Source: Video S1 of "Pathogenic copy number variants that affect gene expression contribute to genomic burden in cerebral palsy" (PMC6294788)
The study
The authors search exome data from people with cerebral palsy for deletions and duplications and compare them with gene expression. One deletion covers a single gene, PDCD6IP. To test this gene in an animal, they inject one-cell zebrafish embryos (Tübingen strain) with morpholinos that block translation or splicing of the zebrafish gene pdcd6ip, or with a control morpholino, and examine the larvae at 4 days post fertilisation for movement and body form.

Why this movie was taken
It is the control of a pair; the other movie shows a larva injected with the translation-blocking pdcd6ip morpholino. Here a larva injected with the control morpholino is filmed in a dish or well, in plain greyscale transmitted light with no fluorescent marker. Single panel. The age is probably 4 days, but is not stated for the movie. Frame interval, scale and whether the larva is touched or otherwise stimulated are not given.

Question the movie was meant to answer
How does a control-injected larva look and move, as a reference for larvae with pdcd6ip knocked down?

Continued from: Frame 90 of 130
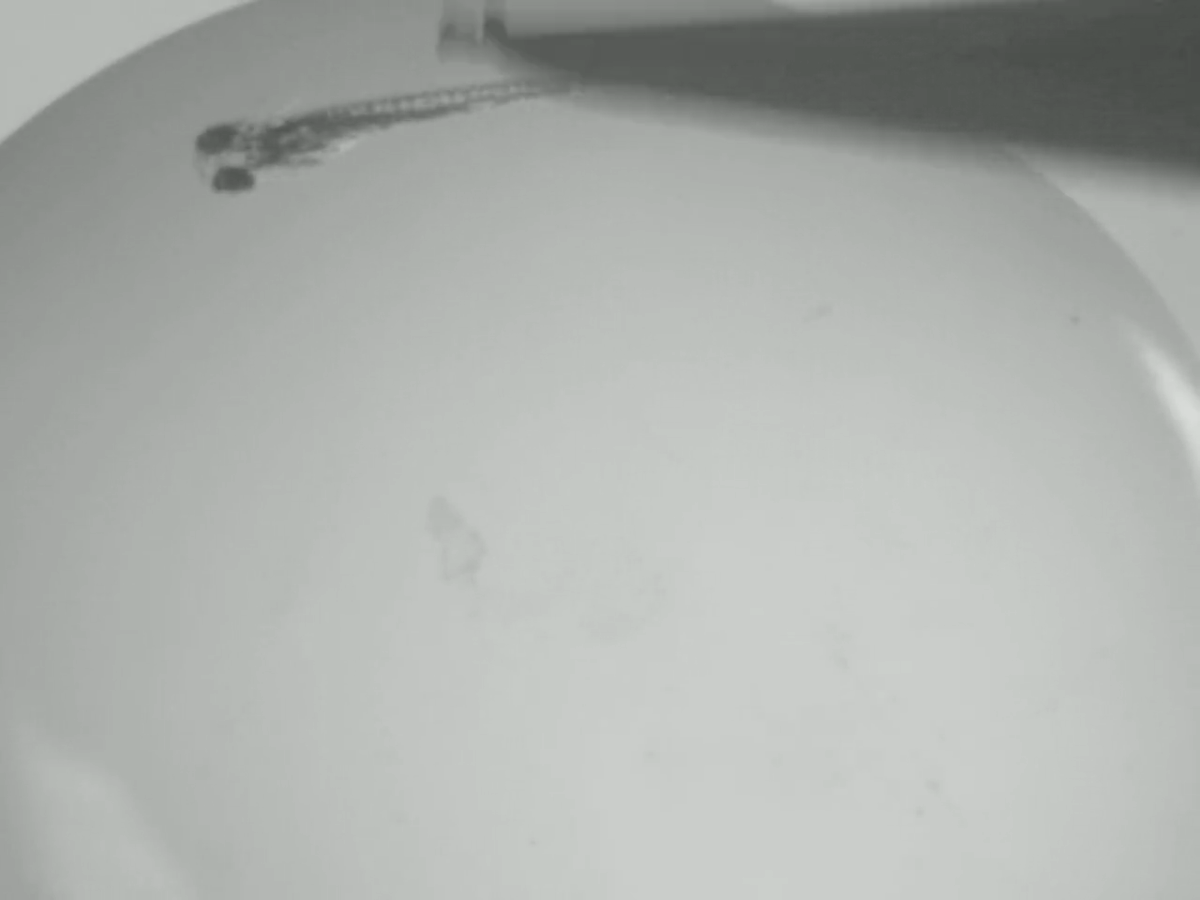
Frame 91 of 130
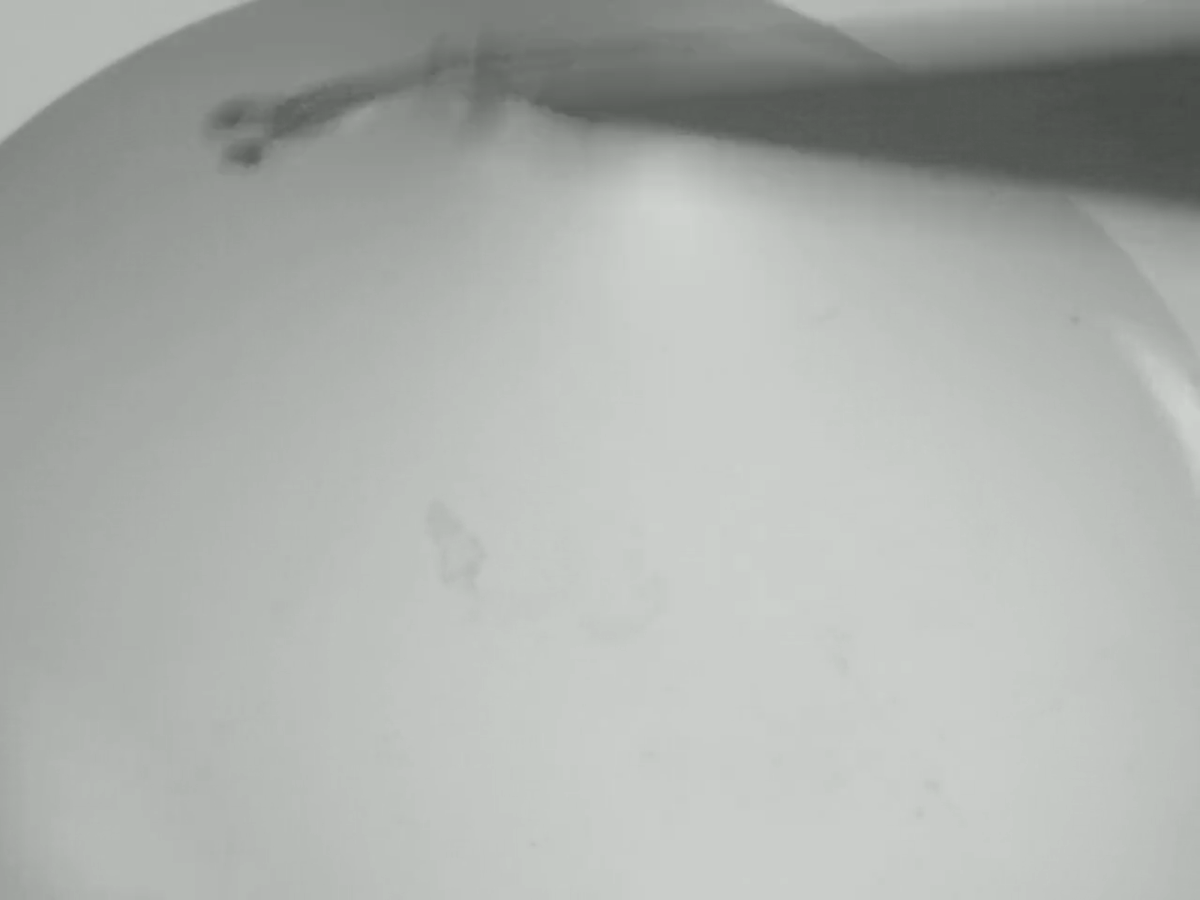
The larva is probably being touched now, but the frames do not yet show an escape. The probe tip has crossed from the back side onto the mid-body line in one frame, while the larva's image shifts the opposite way, toward its back: about a fifteenth of a body length at the eyes and roughly a tenth at the mid-body. The head moves slightly tailward rather than advancing, and the debris farther away stays almost fixed, so the dish has not shifted.

A simple push by the probe should carry the body the other way. A new bright patch beside the probe suggests that the dented water surface is bending the light, and the blurred tail appears stretched, so refraction probably explains much of the shift. A muscle-driven bend toward the back side could be hidden within it.

If contact is real, trunk skin touch neurons are now excited. Swimming after the probe lifts would demonstrate a motor response; this frame alone does not.

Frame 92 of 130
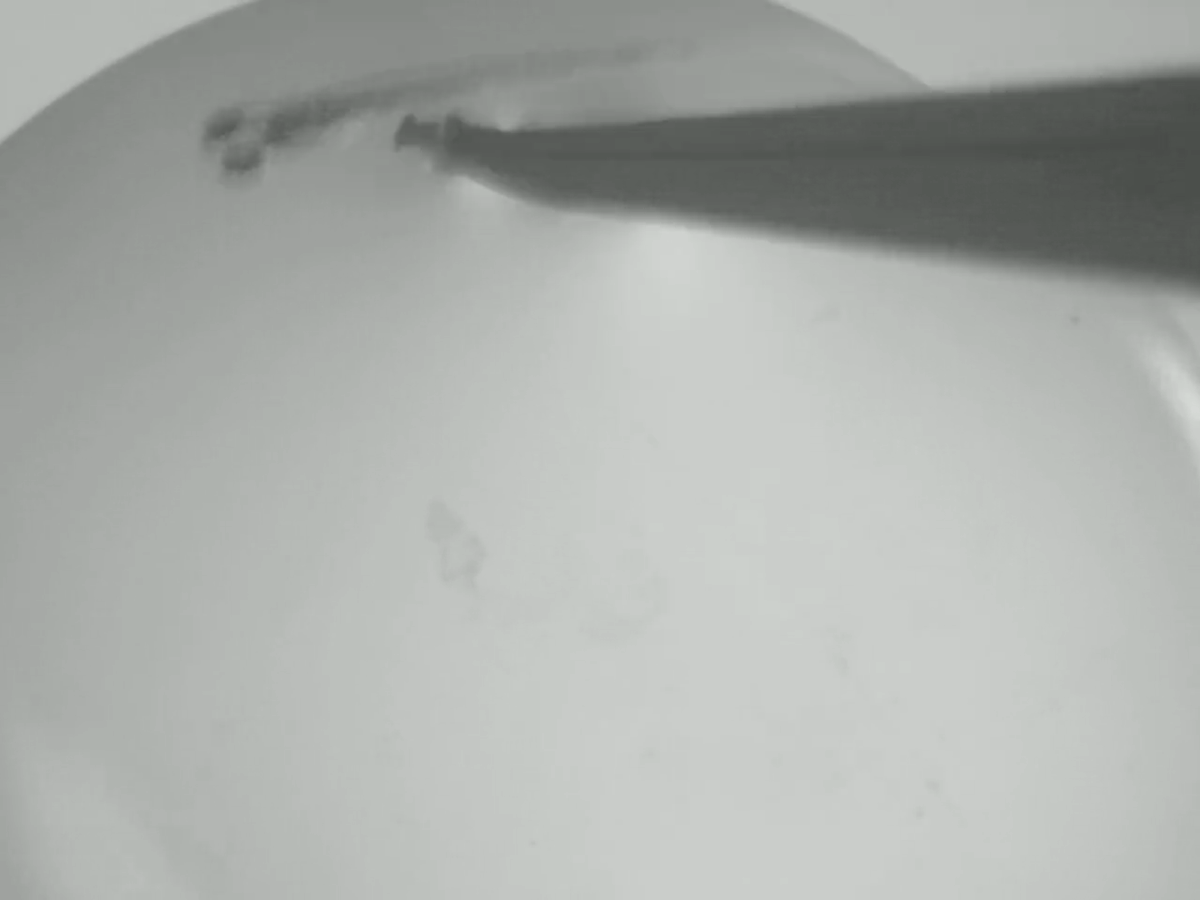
The larva still does not escape: its head stays almost in place, with the eyes moving only about a fortieth of a body length, while the trunk and tail ease from the sharper, stretched bend of the previous frame into a smooth, shallow bow toward the back. The probe has jumped about a fifth of a body length headward and to the belly side, so its tip now lies beside the trunk with a narrow visible gap.

The bow points away from the probe, as it would if pushed water, or a touch within this interval, displaced a flexible body. The dented water surface could also distort the image, and a weak muscle contraction remains possible. A Mauthner-driven escape, however, would usually swing the head. With the tip now clear of the body, the contact I called probable at frame 91 is less certain; the probe may have passed above the larva. Trunk touch neurons and lateral line neuromasts may be stimulated here, but swimming has not been shown.

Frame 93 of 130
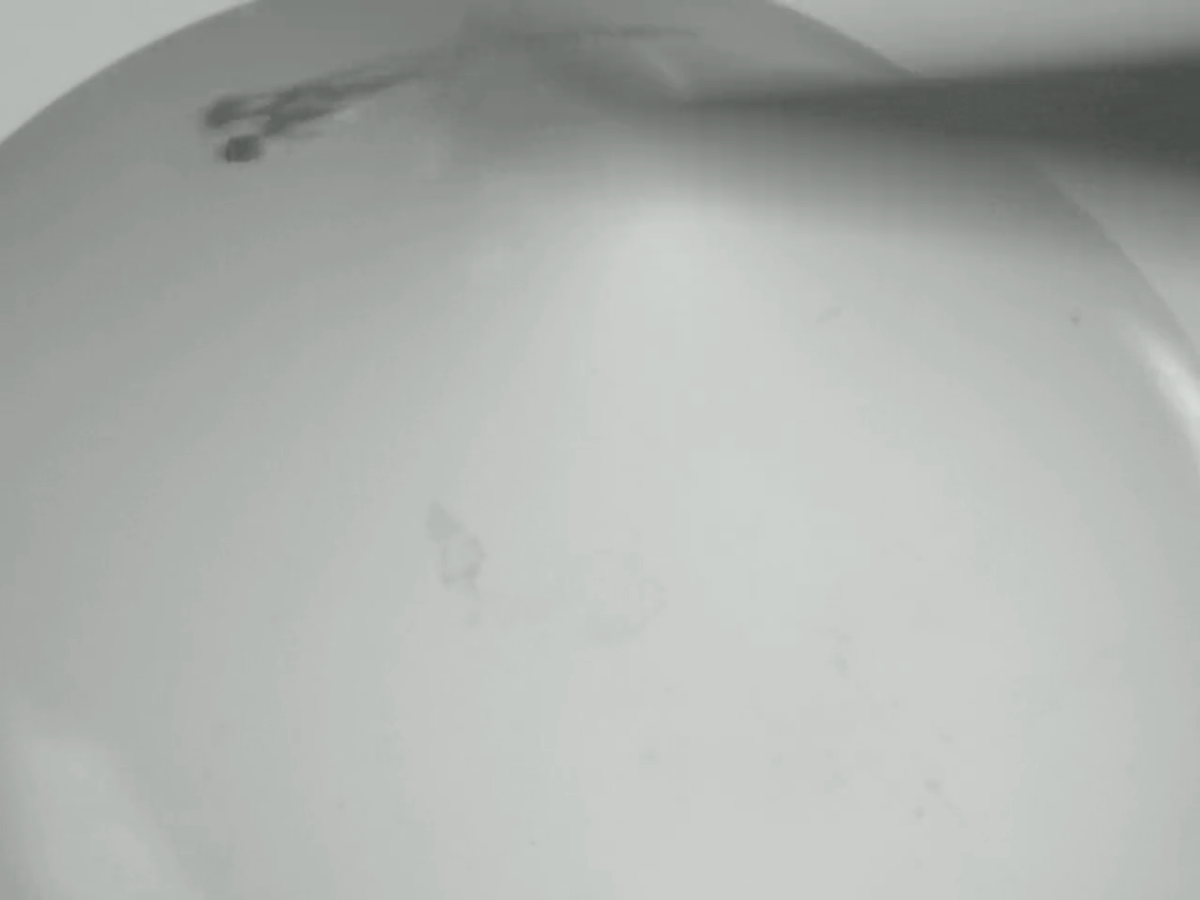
The larva stays in a shallow bow toward the back while the probe sweeps rapidly over it, and no escape is visible yet. The probe is smeared across the mid-body toward the back side, so it crossed quickly within one exposure. The eyes and the visible tail shift the same way by roughly a thirtieth to a fortieth of a body length, and the head does not advance.

The debris on the far side of the probe shifts slightly the opposite way, so the view is spreading outward from the contact. As in the first approach, this points to a dented water surface as part of the larva's apparent shift. A real push by the probe or by moving water could lie within it, because probe and body move in the same direction.

If the skin is touched, trunk Rohon-Beard or dorsal root ganglion neurons are probably excited by this abrupt stimulus. The mid-body is hidden, so a muscle contraction there could be missed, but no head turn or C-shaped bend shows. Motor competence still awaits a response.

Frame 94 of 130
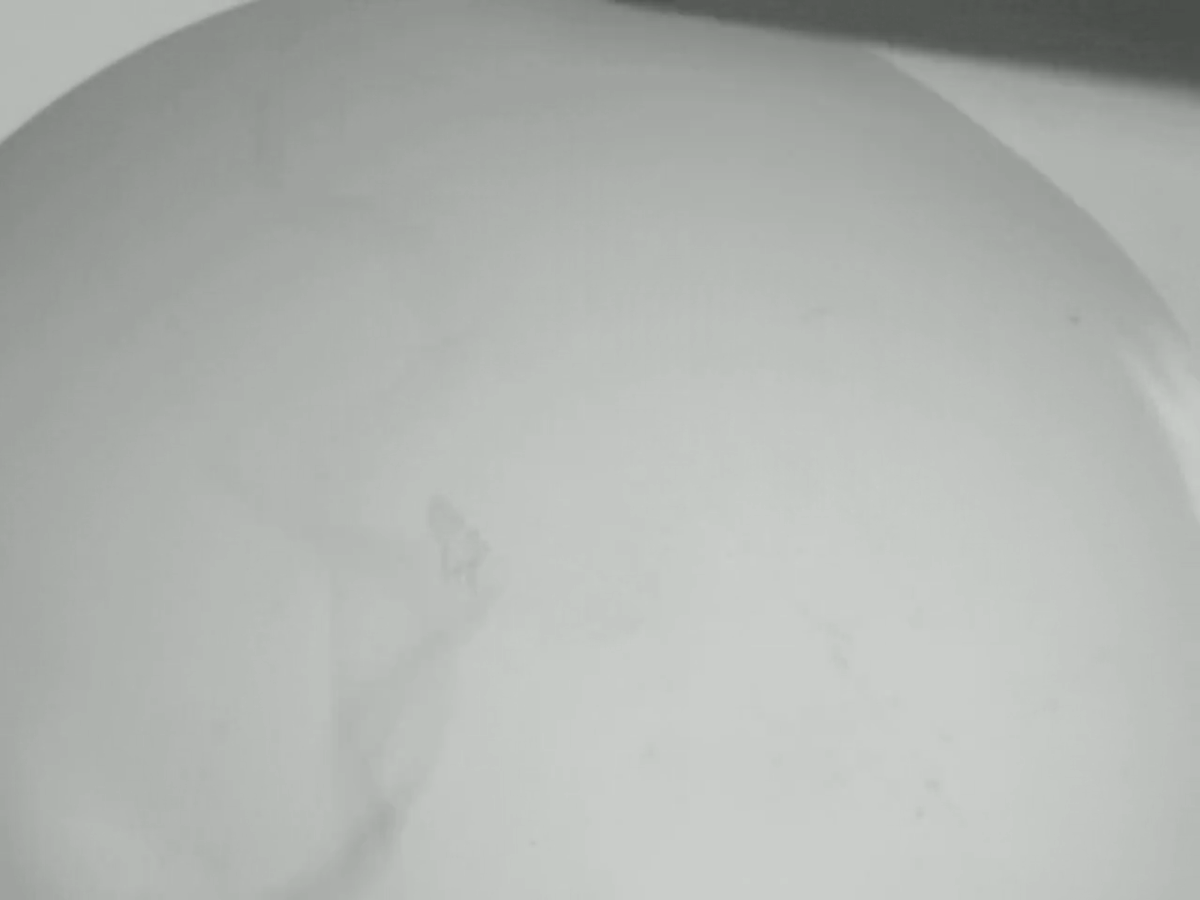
The larva has escaped: within one frame it leaves its resting place, giving the first strong evidence of motor competence in this control. A faint, continuous trail begins near where the head lay, turns through roughly a right angle away from the nearby dish wall, and crosses the open dish. It is darkest about one and a half body lengths away, near the edge of the view. The rim and distant debris stay fixed, and the probe has withdrawn toward the rim on the back side, so neither a dish shift nor a drag by the probe explains it.

The later part of the trail spreads into side lobes, as expected if the body and tail sweep from side to side during propulsion, although separate beats cannot be counted. The blur hides any C-shaped bend, so Mauthner involvement is likely but unproven.

The abrupt sweep at frame 93 probably excited trunk touch neurons, with lateral line input possibly contributing. In younger zebrafish, needle touch turns the body away from the stimulated side, and robust touch escapes can be triggered by circuits within the spinal cord as well as through the hindbrain [PMC4904276]. The turn to the belly side, away from the probe's last position, fits that pattern, but the exact point of contact is unknown.

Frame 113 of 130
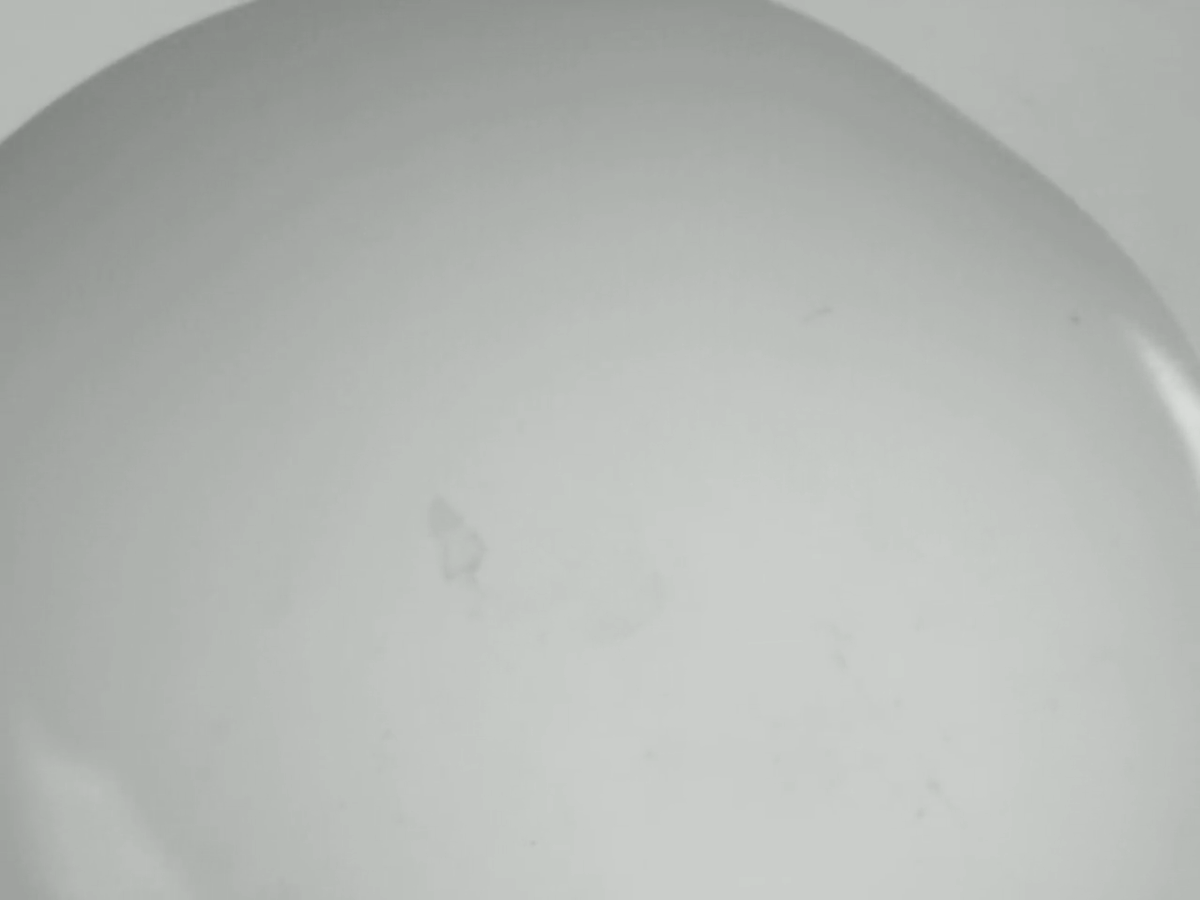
The larva's escape ends in a pause at the edge of the view, and a second abrupt move then carries it out, which strengthens the evidence that this control's motor circuits work. At frame 95 only the tail end remains, smeared into a fan of overlapping positions with distinct lobes, as expected from side-to-side tail sweeps. The fan shrinks through frame 98, and by frame 99 the tail is sharp and still, with the rest of the body already beyond the frame. It holds within about a hundredth of a body length through frame 103, fades slightly in that frame and is gone in frame 104, while the debris stays fixed.

A still tail that vanishes within one frame points to a new muscle-driven bout rather than slow drift. The probe retreats from view before this departure, so it does not visibly prompt it, although a delayed effect of the earlier stimulus is possible. In larvae generally, a fast escape bend is followed by alternating swimming that spinal circuits can sustain after the touch ends, and bouts are separated by rest. The fan is direct, if blurred, evidence of that tail beating, but its rate cannot be read. The nearly empty field at frame 113 shows only that the larva remains beyond the edge.

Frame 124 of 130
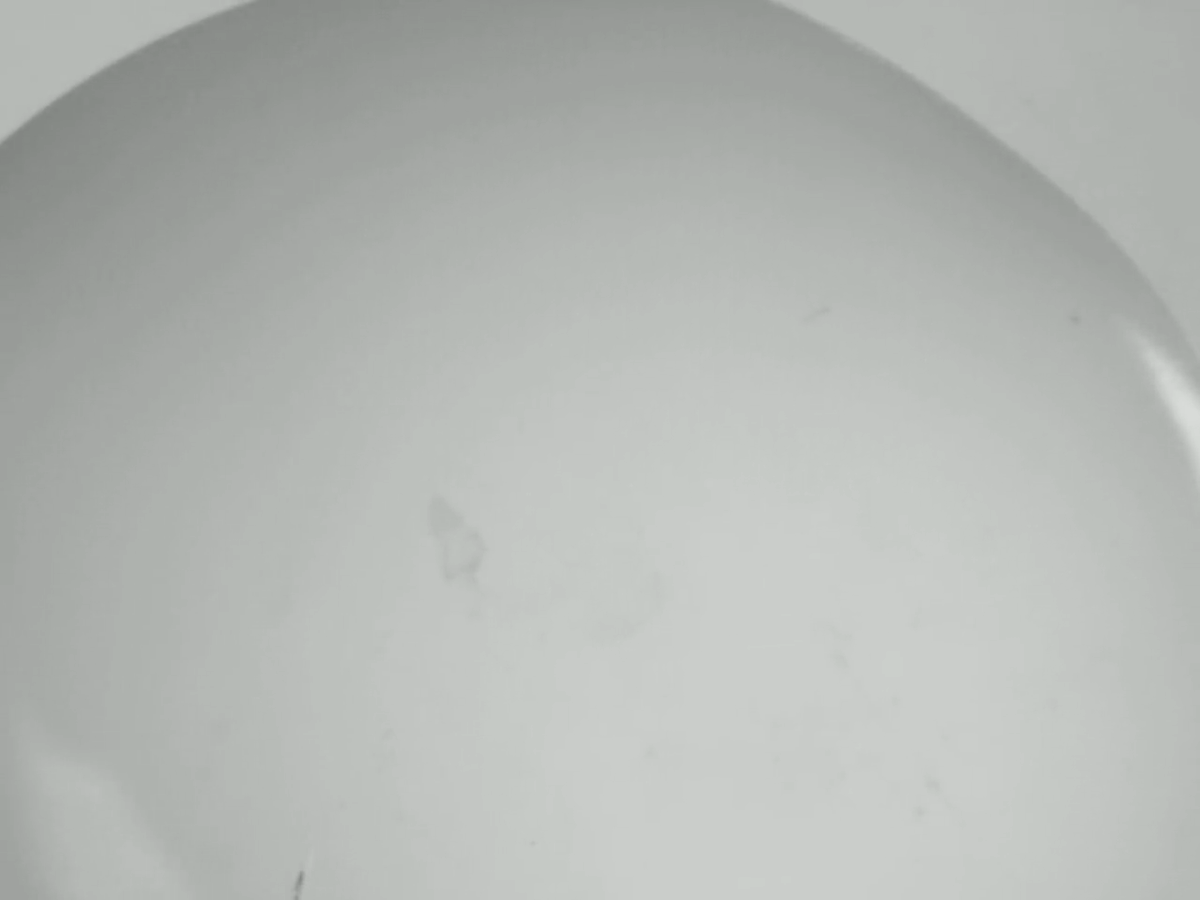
The larva has made another abrupt move and come back to rest just beyond the field's edge, with only its tail end in view. A thin, dark process, absent at frame 113 except for a faint trace, is fully present at frame 114, then creeps by less than a hundredth of a body length through frame 124. A faint pale line beyond its tip is probably the transparent fin fold. The dish-floor debris stays fixed, so the larva moved rather than the dish.

The tail lies about an eighth of a body length to the side of where it last rested and is tilted about 15 degrees differently. Swimming straight ahead, with the head beyond the edge, would not bring the tail back into view, so the larva has probably turned. Its arrival within one frame argues against drift and for a muscle-driven turn. No probe is visible, so this was probably self-generated, though a stimulus beyond the field cannot be excluded.

Brief moves separated by stillness fit the intermittent swimming of healthy larvae, in which spinal circuits fall quiet between bouts. With the head and trunk hidden, posture and any small movements there cannot be judged.

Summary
A zebrafish larva of this probable age (about 4 days) swims when sensory neurons and hindbrain reticulospinal cells recruit spinal circuits that contract the segmental muscles on alternate sides. This control larva rested with a straight body through frame 73 while a probe approached. The probe met the water surface by about frame 75, and the dish shifted by frame 78. The apparent tail bow at frames 81–82 was at least partly optical: the dented surface spread the view outward, moving the image of the floor too. As the probe lifted at frames 84–85 the image smeared, and by frame 90 the larva lay about a seventeenth of a body length from its earlier place, through passive drift or a weak flick.

The probe returned at frame 90, probably touched or pushed the trunk at frames 91–93, and the larva left within one frame, by frame 94. It turned through about a right angle and travelled about one and a half body lengths with side-to-side sweeps. Trunk touch neurons probably triggered this escape, perhaps with lateral line input. The tail beat at the field edge through frame 98, lay still in frames 99–103 and vanished in frame 104. It reappeared turned in frame 114, stayed still through 124, and vanished again at frames 125–126. The unknown frame interval prevents conversion to seconds.

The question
The movie answers the question partly. It shows the control's appearance well: at frames 1–73 the larva has a straight trunk and tail, pigmented eyes and no obvious swelling around the heart or belly. It also shows rest, a rapid escape after probe stimulation (frames 93–94), then brief moves separated by stillness. This is a usable reference for touch-evoked escape. In the companion movie, the larva injected with the translation-blocking morpholino has a rounded bulge on its belly side and a gently curved body, but moves about before any probe appears. The contrast is thus not simply between moving and not moving.

Swimming quality remains unmeasured, because blur hides the escape bend and beat rate, contact is never certain, and the larva leaves the field. Without scale or frame rate, speed and latency are unknown. One larva per condition cannot show variation or establish what pdcd6ip loss changes.

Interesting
First, the larva showed no visible response to the probe's gradual approach and slow slide (frames 65–82), yet escaped after an abrupt sweep (frame 93). Its circuits may respond preferentially to sudden or direct contact. I am moderately sure of the contrast but not its cause; calibrated water jets and touches, with lateral line hair cells ablated, would test it.

Second, the disturbance at frames 84–85 left a small real displacement but no departure. Refraction explains part of the smear, but not the net shift, which could be a weak flick or a passive push; I favour neither. High-speed side and top views with muscle calcium imaging, compared with an anaesthetised larva, would separate them.

Third, after the escape the tail vanished, returned and vanished again, each time within one or two frames and with no probe visible. Such sudden steps make drift unlikely and suggest repeated bouts or turns, perhaps spontaneous or a lasting aroused state; I am moderately confident that they are muscle-driven, less so of the cause. Whole-dish filming, with and without touch, would separate the two, and comparing controls with pdcd6ip knockdowns could show whether pauses and later bouts depend on the gene.

